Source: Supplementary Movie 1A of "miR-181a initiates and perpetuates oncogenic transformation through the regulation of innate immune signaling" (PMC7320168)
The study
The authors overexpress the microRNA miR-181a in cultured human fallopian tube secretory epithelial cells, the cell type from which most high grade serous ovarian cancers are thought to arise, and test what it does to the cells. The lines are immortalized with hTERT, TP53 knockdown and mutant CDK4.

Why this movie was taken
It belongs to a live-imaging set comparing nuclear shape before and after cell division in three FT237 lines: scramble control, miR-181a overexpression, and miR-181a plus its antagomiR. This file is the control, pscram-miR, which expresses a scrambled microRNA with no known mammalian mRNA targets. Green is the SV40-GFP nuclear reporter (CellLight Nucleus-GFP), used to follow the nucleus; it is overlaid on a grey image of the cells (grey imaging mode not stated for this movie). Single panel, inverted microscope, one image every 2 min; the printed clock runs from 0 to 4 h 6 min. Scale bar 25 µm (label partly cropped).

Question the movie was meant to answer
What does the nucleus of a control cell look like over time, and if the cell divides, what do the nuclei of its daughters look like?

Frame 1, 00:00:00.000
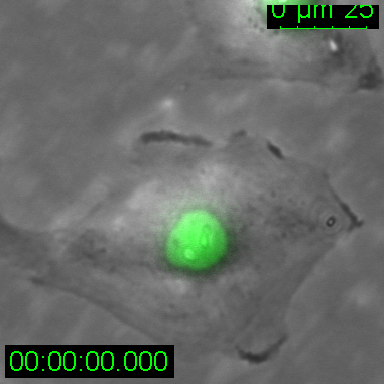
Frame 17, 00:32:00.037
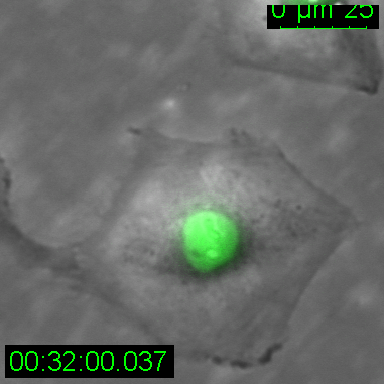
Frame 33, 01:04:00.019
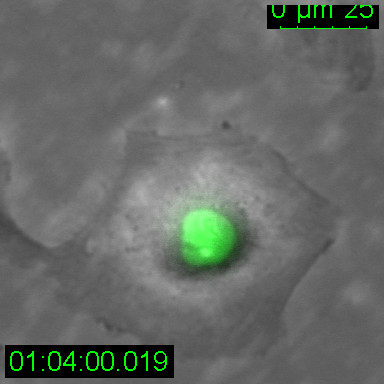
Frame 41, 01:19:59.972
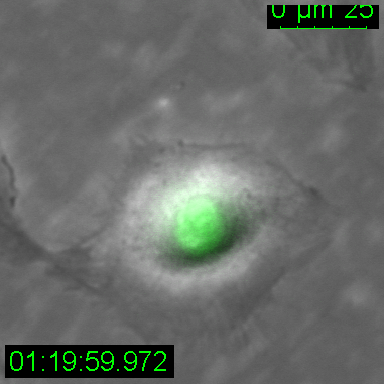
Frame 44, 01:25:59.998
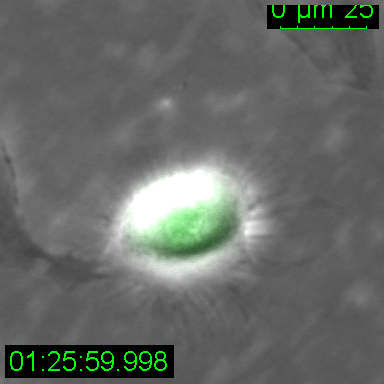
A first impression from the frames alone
The farther daughter stops at, and re-occupies, the mother's old cell corners. The farther daughter's front advances fast at 136-150 min. Its tip then halts almost where the mother's pointed corner ended at 0-60 min, within a few µm by eye, and stays there to 246 min. Her second ruffling corner at 172-192 min lies close to the mother's lower ruffling margin, and the inward-curved edge between the corners resembles the mother's edge there. A fixed substrate speck keeps its position, so stage drift does not create the match. In other cells, retraction fibres and persistent integrin or reticular adhesions can mark the interphase footprint through mitosis. The inference is that this daughter reuses inherited adhesive sites or deposited matrix. The notes treat these corners as newly competing protrusion zones and never compare them with the mother's outline. The nearer daughter does not copy the footprint as closely, so the effect may be one-sided.

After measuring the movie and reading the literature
Daughter cell regrows into its mother's old corner
After one control fallopian-tube cell divided, one of its two daughters spread back to about where the mother's pointed corner had been two hours earlier and paused there before moving past it, while the other daughter ignored the old outline; this kind of 'footprint memory' is already described in other cells.

The decisive tests are missing. Only one division could be measured, one of its two daughters matches, and nothing in the movie labels adhesions or matrix.

A control fallopian-tube cell rounds up, divides, and its daughters spread again. The first reader noticed that the lower-right daughter seemed to stop where the mother's pointed corner had been. After removing stage jitter and subtracting the empty field seen during mitosis, the core of this holds: the mother's tip at 0-32 min and the daughter's at 148-224 min have mean positions 0.6 µm apart, with about 1 µm of scatter.

Much of the rest must be narrowed. The tip moves on after about 224 min, ending roughly 5 µm beyond. The mother had herself left that corner, drawing back about 8 µm by 56-72 min, so the match is to an older outline. The inward-curved edge is reached to within 0.3 µm at 156 and 174 min, but its detected position otherwise lies several µm inside, and from about 210 min it crosses, ending 2.9 µm outside. The lower corner agrees only within 3-6 µm. The sister daughter shows no match, and rotating or mirroring the mother's outline does as well in 0.8-4% of poses for one frame but 12-15% for another.

Inherited adhesive sites or deposited matrix are plausible. Fibres cover the mother's former area as she rounds, and some remnants last through mitosis; 13 of 15 spots lie inside her outline, which covers 32% of the field searched. Early on, the daughter's front lies along a surviving fibre piece. But nothing was detected at the stopping point, and the nearest remnant is 7.6 µm away. Coincidence, substrate texture and unseen matrix all remain open, and the cause is untested.

No other movie could be scored. By eye, 1C and 3F show protrusion or settling near old fibres, with confounds; 1B shows daughters that do not rebuild the mother's long process.

The source paper uses this movie for nuclear shape; the part of the review file read does not discuss cell shape, and Supplementary Figs 2C and 3A were unavailable. The phenomenon itself is known: PMC7614879 measures daughters re-occupying the mother's footprint along retraction fibres, with loss or asymmetry as variants, and PMC8257581 shows cells reversing at, and slowly overshooting, the edge of visited ground. What is left is one daughter pausing at a corner vacated before mitosis: worth a look in many divisions, but a low score here.

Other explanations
1. Chance or shape constraint (about 25-30%): the daughter spreads into free ground on the same side and any contractile edge between two attachments is concave. For: one daughter of two; null 0.8-15%; loose lower corner; arc touched only briefly and then crossed. Against: 0.6 µm mean tip offset through a 76 min halt.
2. Substrate guidance independent of the mother (about 10%). For: weak diagonal texture there (43°, coherence 0.23) and a bright patch near the tip. Against: edge chord 58°, similar patches all over the field, and the daughter crosses the line. Not excluded.
3. Stage drift or processing artefact (<2%): excluded by registration and by the empty-field control.
4. Neighbour contact: none seen at the tip at that time. Very unlikely.

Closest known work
PMC7614879 (Ganguli et al. 2023; passages opened): nearest. States that daughters respread along retraction fibres to re-occupy the mother's interphase footprint and measures it by Jaccard index in MCF10A; Ras(V12) lowers it, severs fibres and makes sister respreading asymmetric. Same: footprint re-occupation in human epithelial cells, with loss or asymmetry as a known variant. Left over: only that this one daughter stopped at a corner vacated before rounding. It cites Dix 2018 and Lock 2018, not opened.
PMC8257581 (2021; passages opened): MDCK cells leave footprints, reverse at the edge of visited ground and incrementally overshoot it. Same: pause at, then pass, old ground's edge. Differs: division blocked with mitomycin C; no mother-to-daughter transfer in the passages read.
PMC10431708 (listing only): fibroblast-deposited tracks guide cancer cells.

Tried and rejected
Speck tracking by brightest pixel failed, replaced by template registration. The first edge comparison gave 0.4-0.9 µm at frames 77 and 88 but 3-8 µm at most later frames, with segmentation breaks; re-measuring along normals showed the match is brief and the edge later crosses, so the earlier claim of a rebuilt edge was narrowed. Between 180 and 208 min the dark-edge detector is unreliable because contrast is low. The mother's 0-32 min window was chosen because she matches best there; her tip swept over 20 px in all, which gave coincidence more chances. Remnant search found 15 spots in frames 57-65 but only 6 in frames 47-52, so faint fibres may be missed. Corner scoring in other movies was abandoned: outlines confluent, cropped or displaced.

